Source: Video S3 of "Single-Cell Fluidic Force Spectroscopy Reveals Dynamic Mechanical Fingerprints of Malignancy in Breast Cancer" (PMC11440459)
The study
The authors compare the mechanics and adhesion of human MDA-MB-231 breast cancer cells with different levels of the gap junction protein connexin 43 (Cx43): parental cells (WT), cells with Cx43 silenced (shCx43) and cells overexpressing Cx43 fused to the fluorescent protein Dendra-2 (Cx43D).

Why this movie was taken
It is the Cx43D example of a measurement on an individual cell, meaning one chosen to be clear of neighbours. Bright-field view, one panel; no fluorescence is shown. Cells were plated in 6-well plates about 24 h earlier and kept at 37 °C. A hollow FluidFM cantilever (probably the dark vertical bar; aperture 8 µm) is set to approach the chosen cell at 1 µm/s, stay 5 s with suction of -600 to -800 mbar, then retract 50 µm. Its bending gives the force. Between measurements the probe is cleaned. Frame interval, playback speed and scale bar are not given; the field of view may change.

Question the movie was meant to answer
How does an individual Cx43D cell respond when the cantilever holds it by suction and pulls on it?

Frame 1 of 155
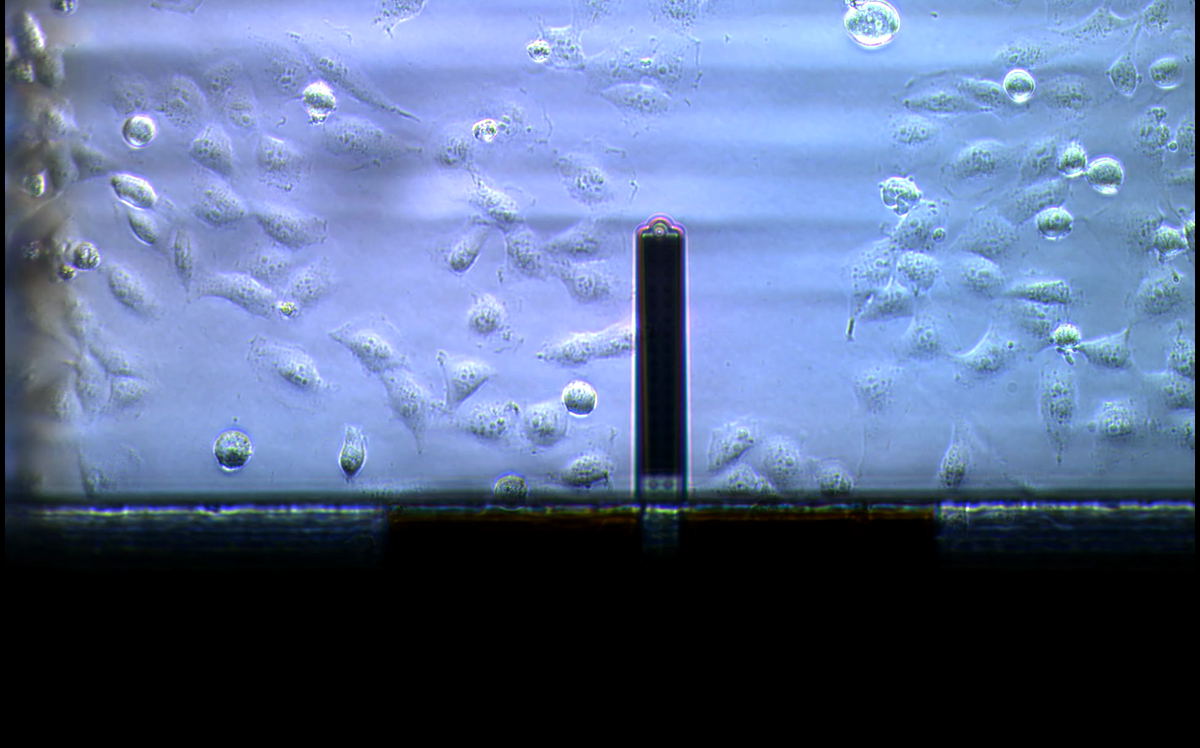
These Cx43D cells, MDA-MB-231 cells overexpressing Cx43–Dendra-2, are adherent and at rest about a day after plating. Most have flattened into polygonal or spindle shapes with granular cytoplasm and thin processes, so they have spread and gripped the substrate. A minority are round and refractile; they could be dividing, weakly attached or dying, and one frame cannot separate these.

Cells of this kind hold on through integrin adhesions coupled to actomyosin, while the cortex and membrane resist deformation. Cx43 forms hexameric hemichannels that dock between touching cells as gap junctions, and in other systems its cytoplasmic tail also interacts with cytoskeletal and scaffold proteins. A cell clear of neighbours has no partner to dock with, so pulling on it mainly tests its attachment to the substrate and its own stiffness. Any Cx43 effect would then probably act through the cytoskeleton or adhesions. Bright-field cannot show where Cx43 lies.

No cell is visibly captured yet: the aperture at the cantilever's free end lies over a cell-free gap, with the nearest cells off to its side. One elongated cell runs beneath the shaft, but that is overlap in projection and does not show contact. The population therefore appears mechanically undisturbed, before a target is engaged.

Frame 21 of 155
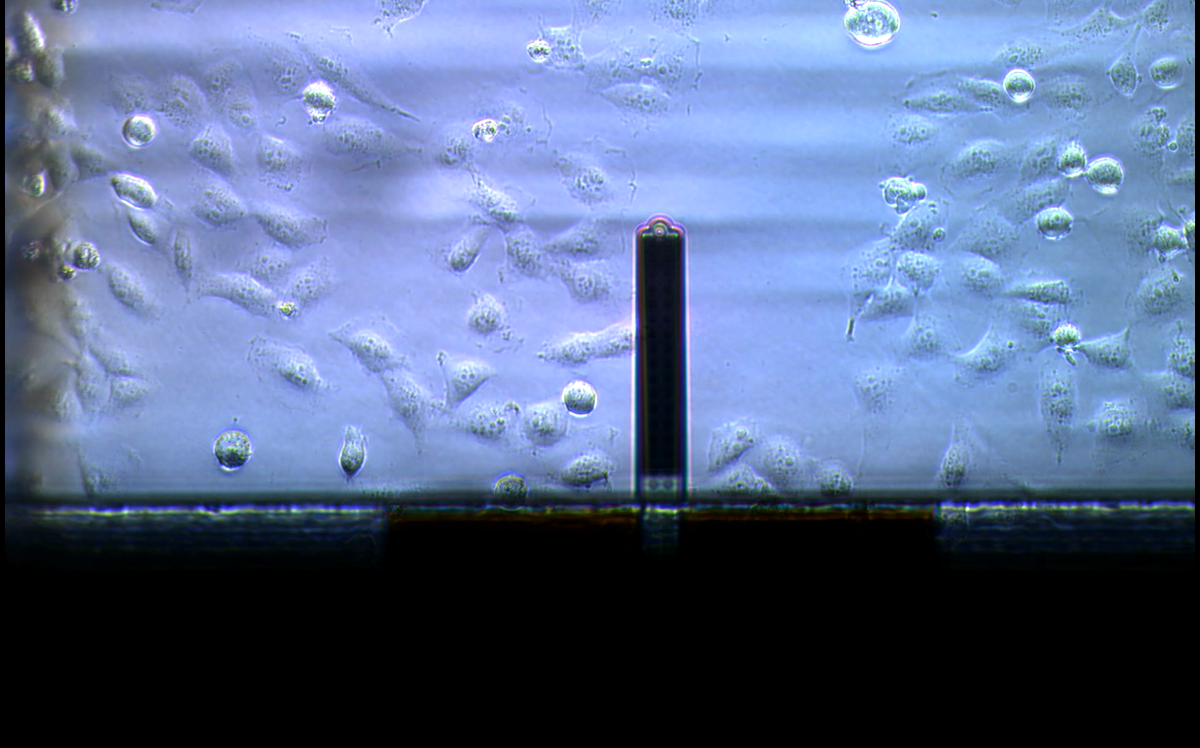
The Cx43D cells stay firmly spread and no target has been engaged. The polygonal and spindle cells keep their outlines and thin processes, and the aperture still lies over bare substrate. The cell running beneath the shaft is also unchanged, so nothing suggests that it is being pulled.

The clearest activity is spontaneous: one rounded, refractile cell at the edge of the cluster across the gap is blebbing. Its lobes rearrange over the interval, and by now rounded protrusions bulge from the side away from the probe. In other cells, blebs form where membrane separates from the actin cortex and myosin-driven pressure pushes cytoplasm outward; actomyosin can then rebuild beneath the membrane and retract them. Apoptosis is a plausible cause here, but late division or poor attachment could look similar. Because the cell is far from the aperture, its shape change is probably not a response to suction and says nothing yet about how a captured cell resists pulling.

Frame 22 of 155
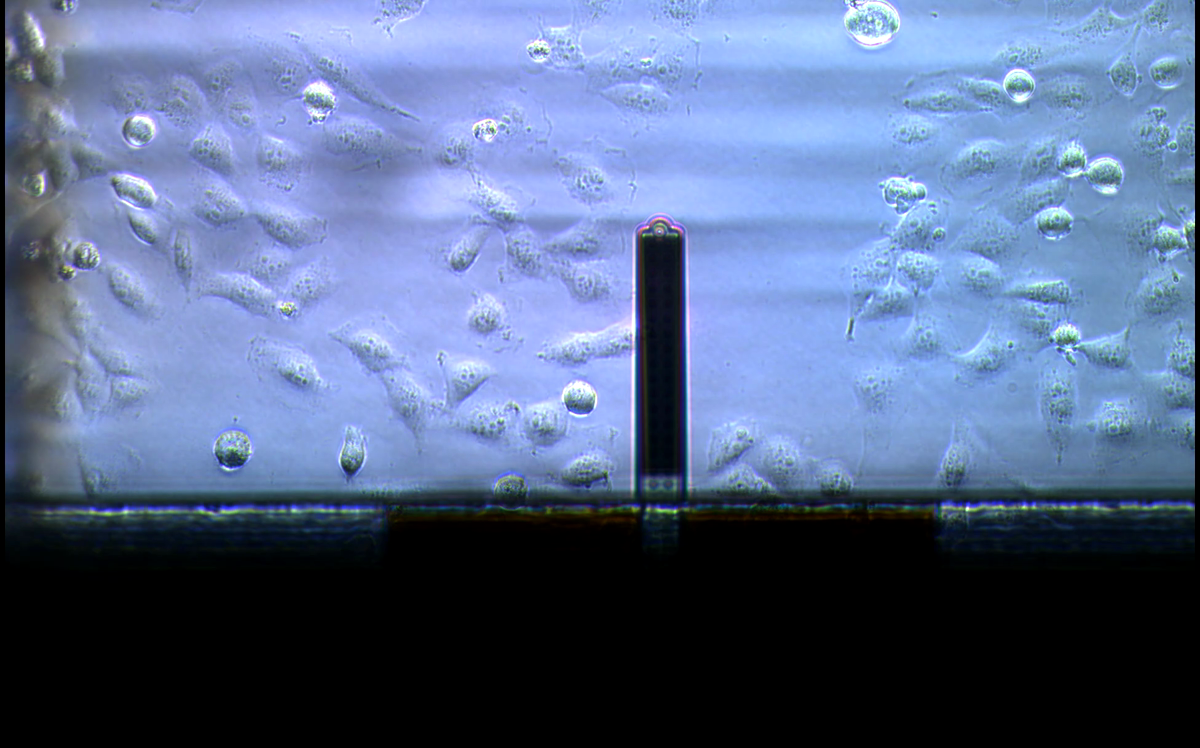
The Cx43D cells did not visibly change over this single frame step. The spread cells on both sides of the gap keep their outlines and thin processes, the rounded cells stay in place, and the aperture still lies over bare substrate. No cell is being held or pulled yet, so this remains the resting state before capture.

The blebbing cell at the edge of the cluster keeps essentially the same lobes, so its surface remodels too slowly to register between neighbouring frames. Because the frame interval is unknown, that gives no bleb lifetime and does not help separate apoptosis from late division or poor attachment. The stability of the spread cells fits adhesions and a cortex near mechanical balance, though one step this short is a weak test of that.

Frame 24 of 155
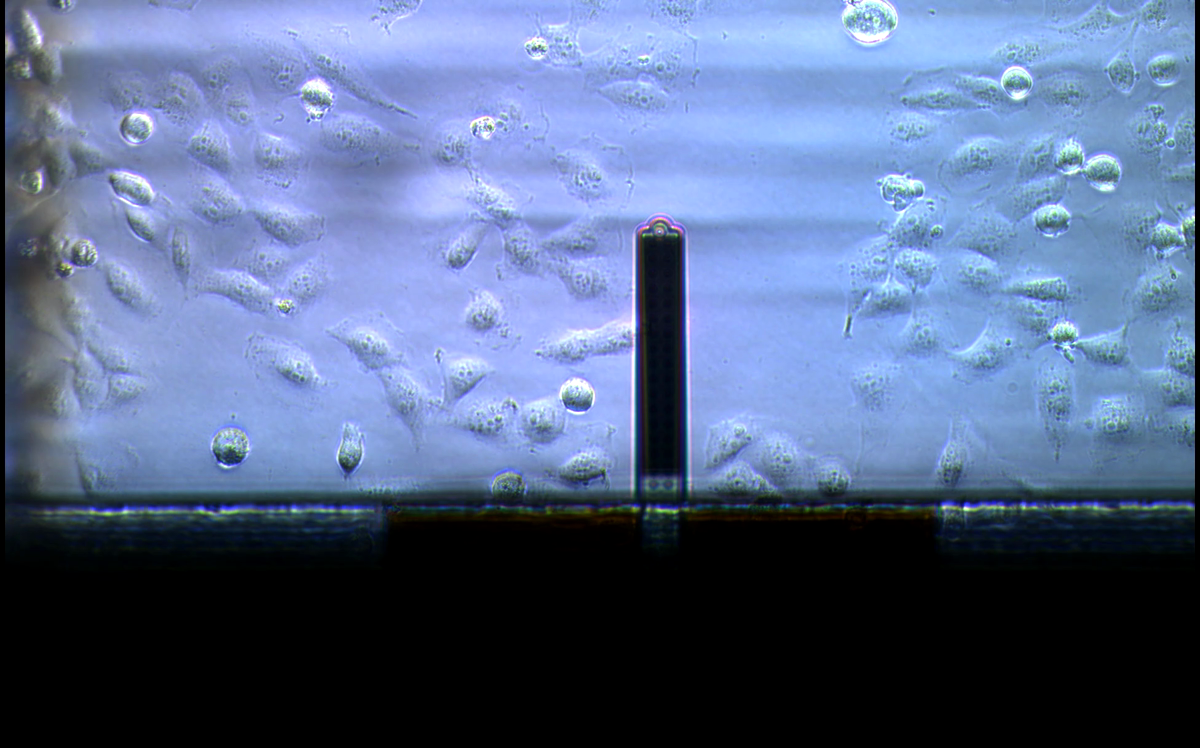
The Cx43D cells remain at rest and uncaptured. All of them shift together by a small, equal amount relative to the cantilever, while keeping their outlines, processes and spacing. Migrating cells would move in different directions and change shape, so this is almost certainly the dish being moved beneath the probe, probably to bring a target to the aperture.

The shift gives a small test of attachment. The elongated cell under the shaft travels with its neighbours instead of staying with the cantilever, which supports the earlier reading that the two only overlap in projection and that the probe does not hold the cell. The round, refractile cells also keep pace with the spread ones, so they are at least resting on or loosely bound to the substrate, though so slight a movement cannot show how strongly. The blebbing cell across the gap keeps broadly the same lobes.

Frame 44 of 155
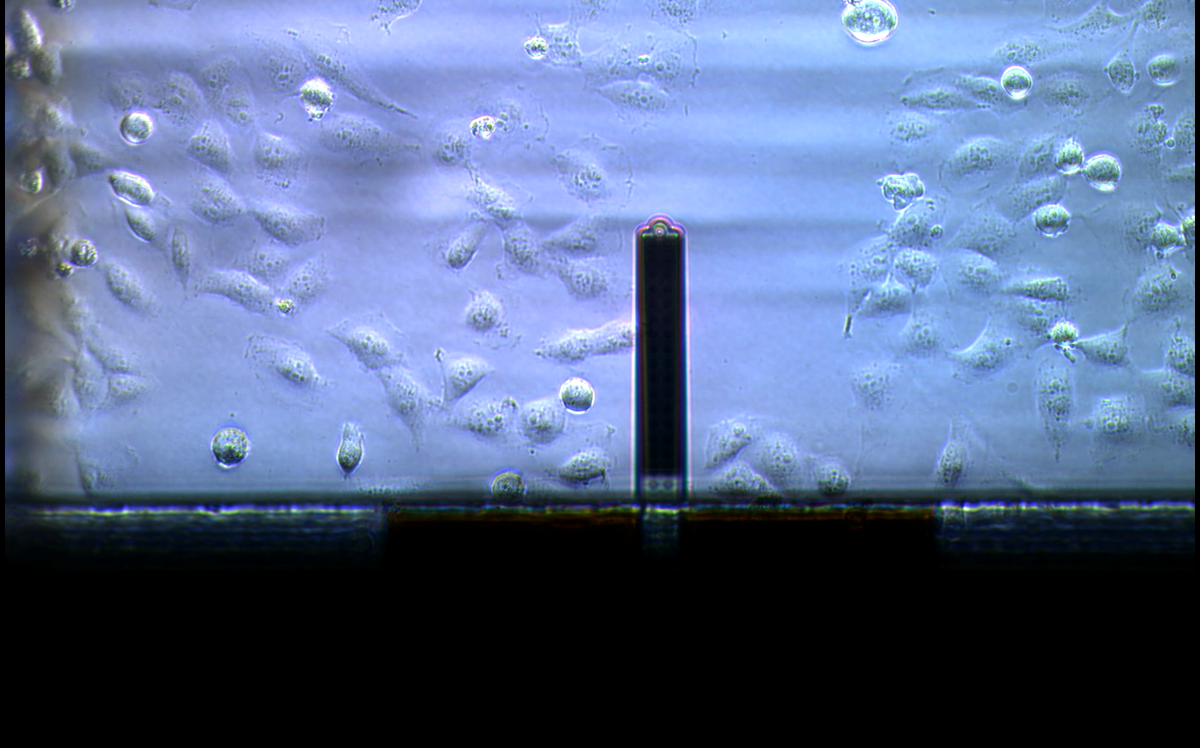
The Cx43D cells stay at rest and none is captured. The small shared shift seen earlier has stopped, and the spread cells now hold their outlines, thin processes and positions relative to the probe, whose aperture still lies over bare substrate. The elongated cell beneath the shaft does not stretch or move either, so no pulling force is evident on it.

Only the blebbing cell across the gap still seems active: its lobes change modestly in outline over the interval while the cell stays in place. That fits continuing cycles in which cytoplasm pushes membrane outward and cortical actomyosin probably rebuilds beneath it, but it does not separate apoptosis from late division or poor attachment. The quiet neighbours suggest that this remodelling belongs to that one cell and is not a response of the whole population to the nearby probe. How a Cx43D cell resists suction and pulling remains untested so far.

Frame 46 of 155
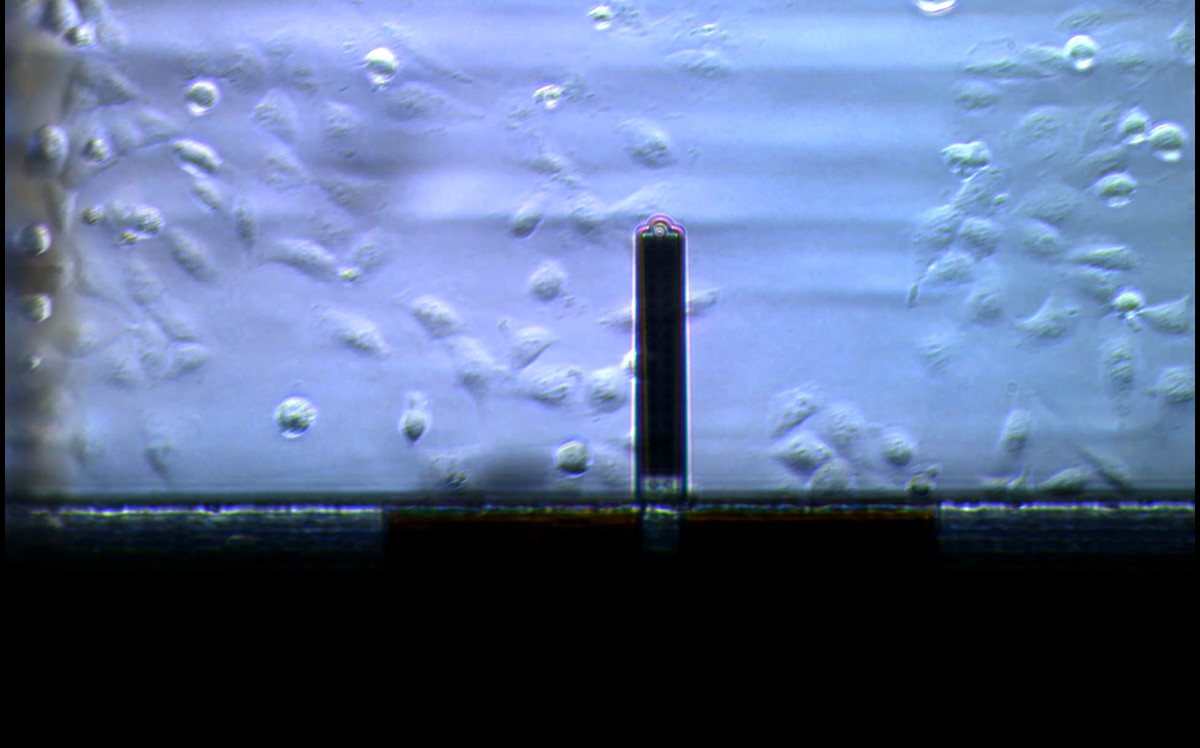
The Cx43D cells are being carried beneath the probe, not moving themselves. Spread, rounded and blebbing cells all shift by the same distance in the same direction while keeping their spacing, so the dish is probably being repositioned to choose a target. The rounded cells keep pace even over this larger move, which supports at least loose attachment, although settled cells could also ride along.

The cytoplasmic granules and thin processes fade because the cells are smeared along their direction of travel while the still probe stays sharp; this is motion blur, not retraction or loss of organelles. The elongated cell now crosses beneath the shaft and emerges on both sides without being dragged or bent, which again argues against contact.

A group of spread cells now lies at the aperture, but none visibly deforms or lifts with it. Capture is not evident, and the response to pulling remains untested.

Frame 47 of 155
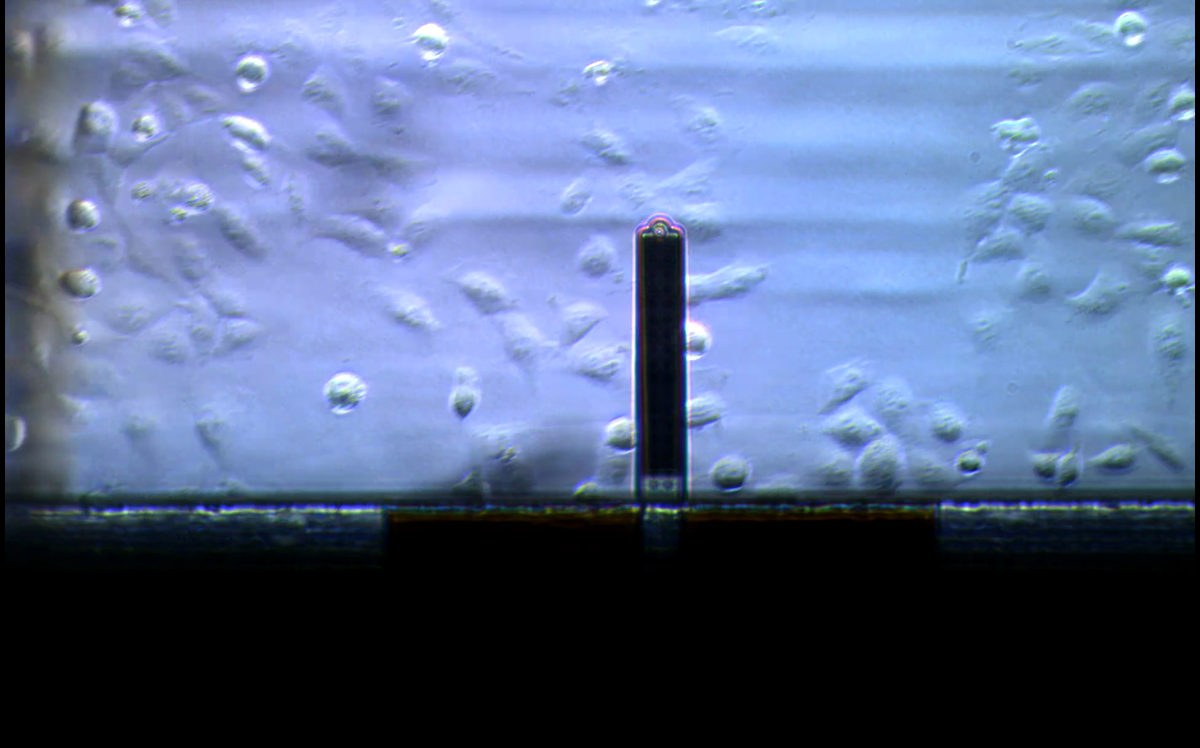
The Cx43D cells are still being carried passively beneath the probe, and none is captured. Spread, rounded and blebbing cells all make the same displacement and keep their spacing and outlines, which points to another dish movement and not migration. The group that lay at the aperture has moved on with its neighbours without stretching or lifting, so it was only in transit.

The new evidence is clearance. A round, refractile cell that was mostly hidden beneath the shaft now emerges on its other side, still round and in step with its neighbours. Rounded cells generally stand taller than spread ones, so the probe is probably held well above the layer. The elongated cell also comes out from under the shaft undragged.

The blebbing cell keeps broadly the same lobes, so transport causes no obvious change in it. Nothing here yet tests how adhesions or cortex resist suction and pulling.

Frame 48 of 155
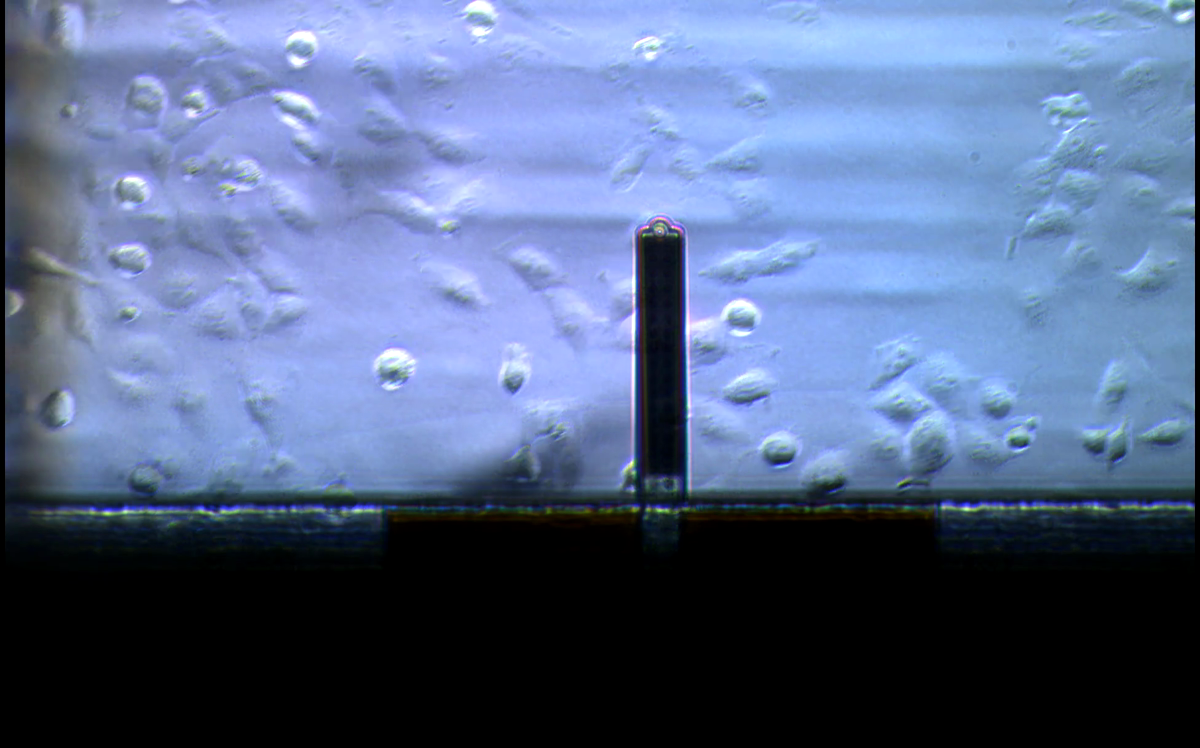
The Cx43D cells are again carried passively beneath the probe, and none shows signs of being gripped. Spread, rounded and blebbing cells share one displacement and keep their spacing, so this is a further dish movement and not migration.

The elongated cell has now cleared the shaft completely, with its tapered end intact and no trailing membrane strand. The round, refractile cell beside it is also fully clear and still round, while two spread cells hidden a frame ago emerge with smooth outlines. Passing beneath the probe therefore left no visible deformation, which supports ample clearance.

Judging from the shared shift, a compact cell that sat alone beside the shaft should now lie under its free end, close to the aperture. It could be the intended target or simply in transit. Because the probe hides it, its shape cannot show whether suction has begun, and the resistance of its cortex and adhesions remains untested.

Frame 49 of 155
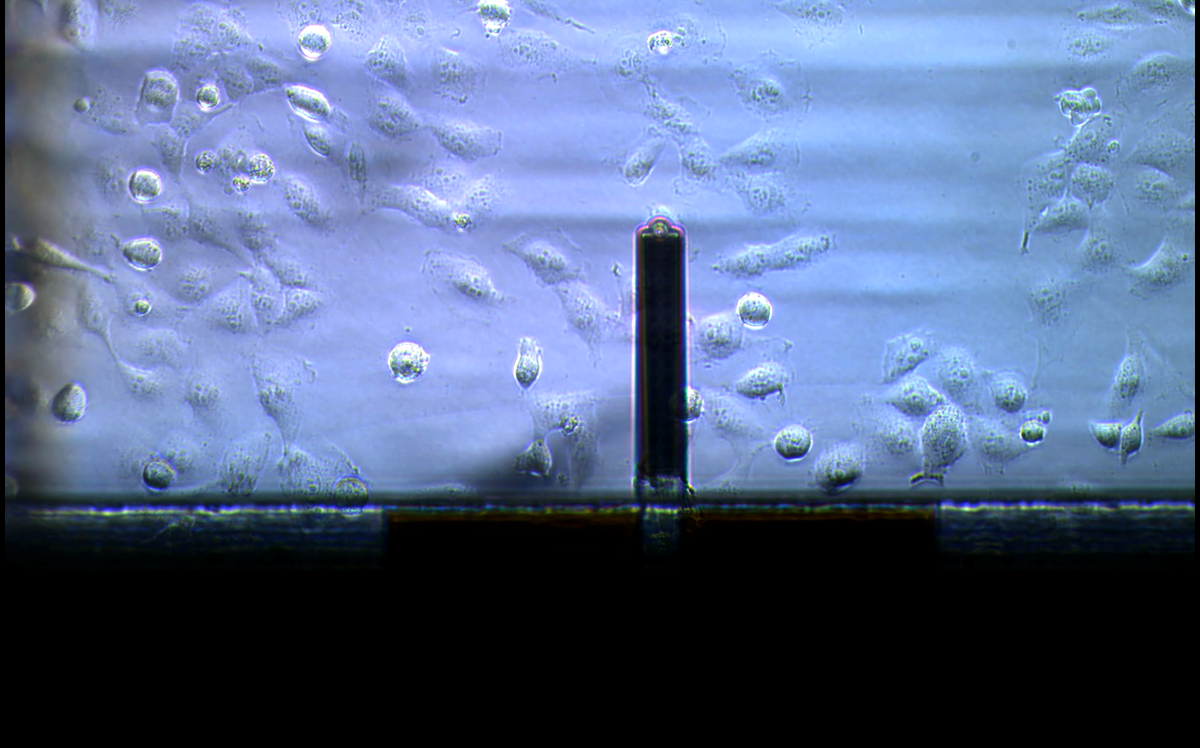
The Cx43D cells come through transport intact, and a probable target is now in place. Every cell makes one more small shared shift and its detail returns as the dish stops: granular cytoplasm, thin edges and a slender process linking two spread cells away from the probe. Adhesions and processes evidently kept their hold, while touching neighbours stay in contact, where Cx43 could dock although bright-field cannot show it.

A pale edge fringed with short spikes lies just beyond the cantilever's free end. Its place among its neighbours matches the upper margin of the compact cell that was in the open before the move, so most of that cell is now hidden under the tip. The spikes are probably retraction fibres or short filopodia still gripping the substrate. The cell is clear of neighbours, as a single-cell measurement requires, and a short row of bead-like remnants that lay next to it now sits beside the shaft.

The margin is not visibly drawn toward the aperture, so contact or suction cannot be inferred and the cell's resistance remains untested.

